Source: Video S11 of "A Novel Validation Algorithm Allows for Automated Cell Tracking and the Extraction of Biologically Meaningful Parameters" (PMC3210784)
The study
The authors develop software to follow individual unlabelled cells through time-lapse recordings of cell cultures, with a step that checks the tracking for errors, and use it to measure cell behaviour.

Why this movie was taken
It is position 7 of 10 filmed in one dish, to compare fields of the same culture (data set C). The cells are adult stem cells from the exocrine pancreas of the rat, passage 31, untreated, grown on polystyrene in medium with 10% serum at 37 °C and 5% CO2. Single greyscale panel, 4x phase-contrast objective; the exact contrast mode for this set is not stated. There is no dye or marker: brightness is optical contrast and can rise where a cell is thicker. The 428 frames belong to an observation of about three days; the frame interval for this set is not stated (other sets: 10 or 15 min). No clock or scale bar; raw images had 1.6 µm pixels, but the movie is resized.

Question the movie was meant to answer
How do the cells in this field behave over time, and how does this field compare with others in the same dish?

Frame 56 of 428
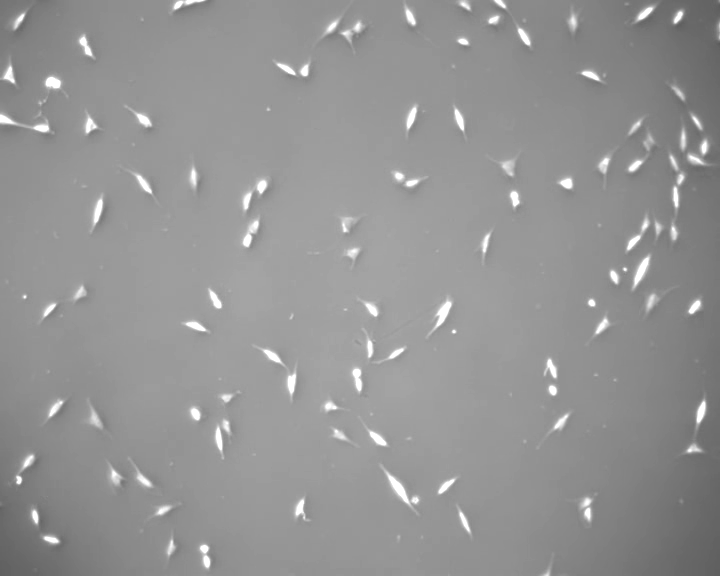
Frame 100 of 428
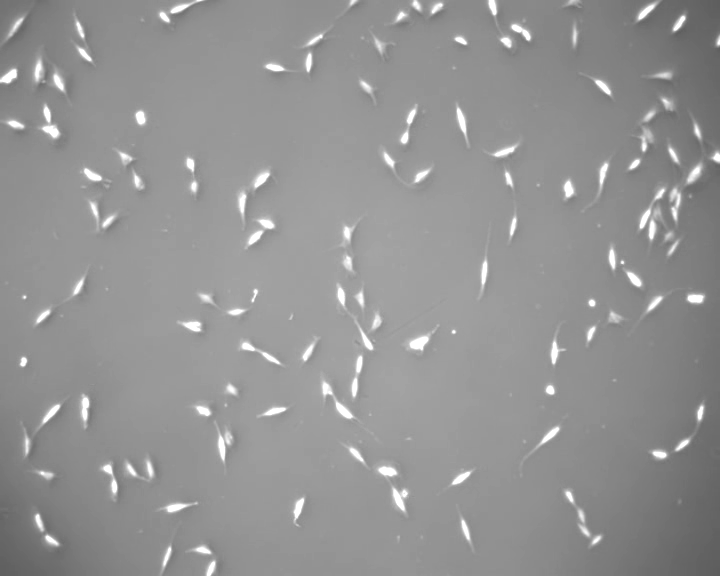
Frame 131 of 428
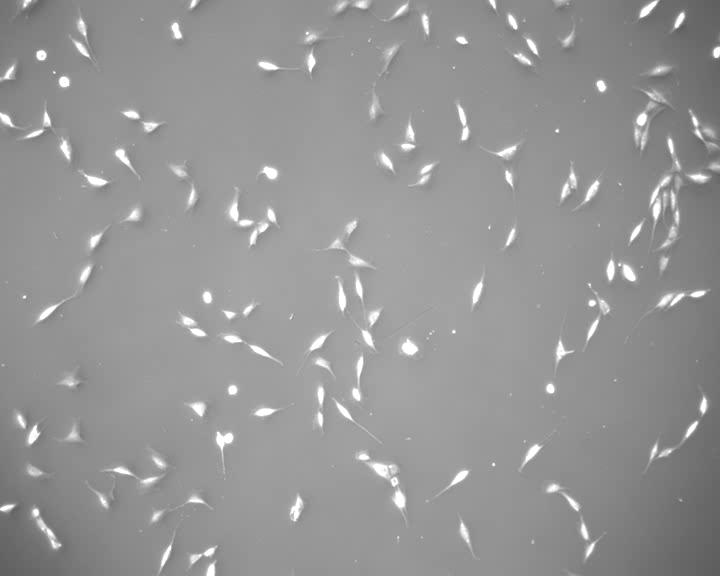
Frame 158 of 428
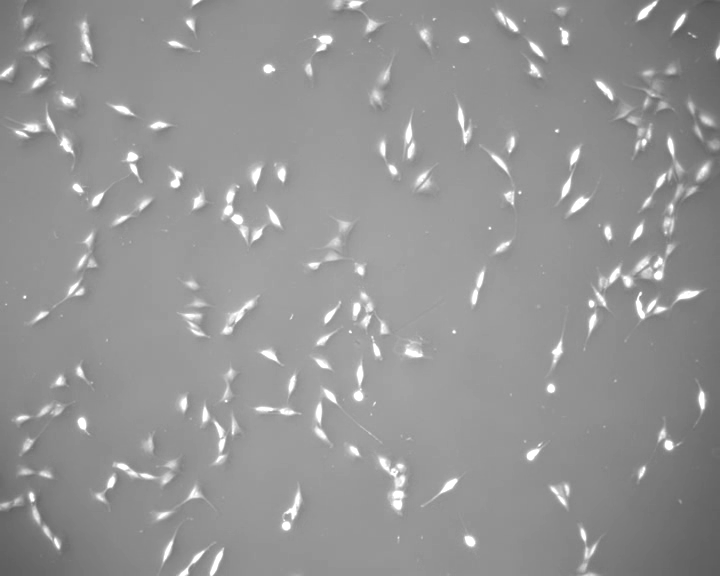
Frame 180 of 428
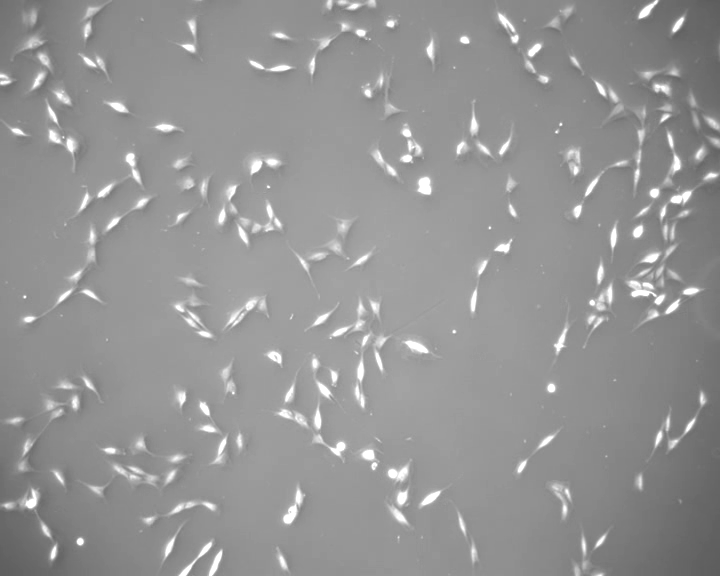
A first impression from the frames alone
A cell that stays unspread for most of the first day appears to found an unusually fast, in-step clone. The cell sits compact or angular on the plastic until about frame 100, then divides by about 110. What look like its two daughters round together at about 162-171. The tight group in their place rounds together at 217-222 and respreads as about six cells, and the arm it becomes rounds again at 278-291. The gaps are about 50-70 frames, or 8-12 h if the movie spans three days, against 15-25 h per doubling for the whole field. The sister pair born beside it at 56-62 waits until about 171. Delayed attachment followed by fast cycling could mean a distinct cell state, growth to a large size before the first division and then size-reducing divisions, or a favourable clonal niche. The descent is my reading by position. A neighbouring spindle may contribute, and progeny at 162-171 could not be counted.

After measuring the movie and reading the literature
Late-spreading cell founds a fairly ordinary clone
One rat pancreatic stem cell that stayed compact for about 15 hours did found a small clone that divided almost in step, but its 9-12 hour cycles lie at the fast end of the ordinary range and three of four other slow-to-spread cells checked gave slow clones.

The tests that would show a special state (cell volume, a cycle reporter, sorting of late spreaders) cannot be run on this movie, and the one that can, comparing other late spreaders, came out against it.

The clone is real. The founder is round for 24 frames, stays compact and bright until 89, rounds at 90 and divides by about 96, earlier than reported. It is not small: at frame 86 its outline is at the 70th percentile of the field.

Descent was followed through two clone divisions. The daughters round together between frames 160 and 161. The third round cell at 162 is a neighbouring spindle, undivided since frame 1; its progeny move away, so it does not feed the palisade. The four clone cells round at 217-219 and about seven bodies can be resolved, eight being inferred. The next bout is looser, 278-292.

Cycles are 71, 56-58 and about 60-73 frames, 9-12 h at 10 min per frame. Against about 35 cycles read by eye in other clones of this movie (52-124, median about 76) they are inside the range but fast: only 4 of those 35 are as short as 58 frames, while 4 of 4 second-generation clone cells are. The first sisters differ by at most one frame; none of 11 other sister pairs was that close. These counts speak for a clone at the fast, tight end. They do not make it separate: cells elsewhere gave 54 and 60 frames in the same period, and this clone was chosen because it stood out.

Delayed spreading does not predict speed. Of four compact founders in three sister positions, one had a daughter cycle near 65 frames and three took about 102-135. Size-reducing division is not seen: rounded area per cell is 63-72, 69 and 67 px, though this is projected area.

Close neighbours round together more than distant pairs in 4 of 4 movies within 12 frames, but kinship and contact are not separated. A dish-wide trigger is not supported, although this field had eight rounding starts at frame 216.

The source paper plots cycle times of about 10-15 h for this data set, some shorter, and sibling differences mostly below one or two hours in sets A and B. Sister and cousin similarity and fast or slow clones are known in other cells. Seen: one fast, in-step clone. Untested: why. Ordinary clone, about 82%.

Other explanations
1. Delayed spreading marks a distinct fast state: ~6%. Against: S10 (233,104), round to ~25, divided 55, daughters ~163 and 175 (108-120 frames), then 84-90; S10 (529,260), divided ~50, next ~184 (~135); S5 (154,413), divided ~136-139, one daughter ~241, other not by 298. In the same movie (194,412) divided at 140, progeny ~214-216 (74-76). For: S12 (211,132), rounded ~93-97, one daughter at 161, ~65 frames, and the second compact clone of this movie (62-64).
2. Oversized founder with size-reducing divisions: ~2%. Against: rounded area per cell constant over three divisions. Saturated projected area, so volume is untested.
3. Contact or niche coupling: ~7%. For: an unrelated adjacent spindle rounded one frame after the daughters (161/162); two adjacent cells of different birth rounded together at 132. Against: two chosen coincidences; kin and contact cannot be separated by the pair statistic.
4. Dish-wide or acquisition event: ~3%. For: 8 rounding starts at frame 216 in this movie, the frame before this clone's bout. Against: no frame-difference jump, counts overall near Poisson (variance/mean 1.03), cross-position correlations -0.06 to 0.23.

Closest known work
Nearest: PMC3210784 (source, opened): same dish; cycle range and sibling symmetry cover most of this. PMC6299096 (opened at passages): colon cancer line, sister intermitotic correlation 0.73, cousin 0.34, not due to proximity; same kind of similarity, different cell. PMC6447157 (opened at passages): bone-marrow stromal colonies divided into slow, moderate and fast progenies, slow ones with longer lifetimes, some twins asynchronous; same clone-level heterogeneity; the passages read contain no delayed-spreading test. PMC12271079 (abstract opening only): model of lineage-correlated cycle durations. Left as new: only the description of one late-spreading founder with a fast, tightly timed clone.

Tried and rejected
Central field searched first and rejected before the right-hand site matched all dates. The automatic round-cell detector found the founder (90-93) and spindle (162-163) but missed dumbbells and clusters, so cycles were read by eye and not blind. Pair statistic, events <30 px apart within 12 frames, observed vs expected: main 124 vs 82; S10 85 vs 51; S12 77 vs 55; S5 128 vs 70; at 3 frames the excess is small in main (34 vs 25.9) and S10 (17 vs 14.9). No formal significance test was run, and re-detections may inflate the counts. No repeated or spliced frames found. Tests the strong claim needs and that cannot be run here: cell volume, cycle-phase reporter, sorting of late spreaders.

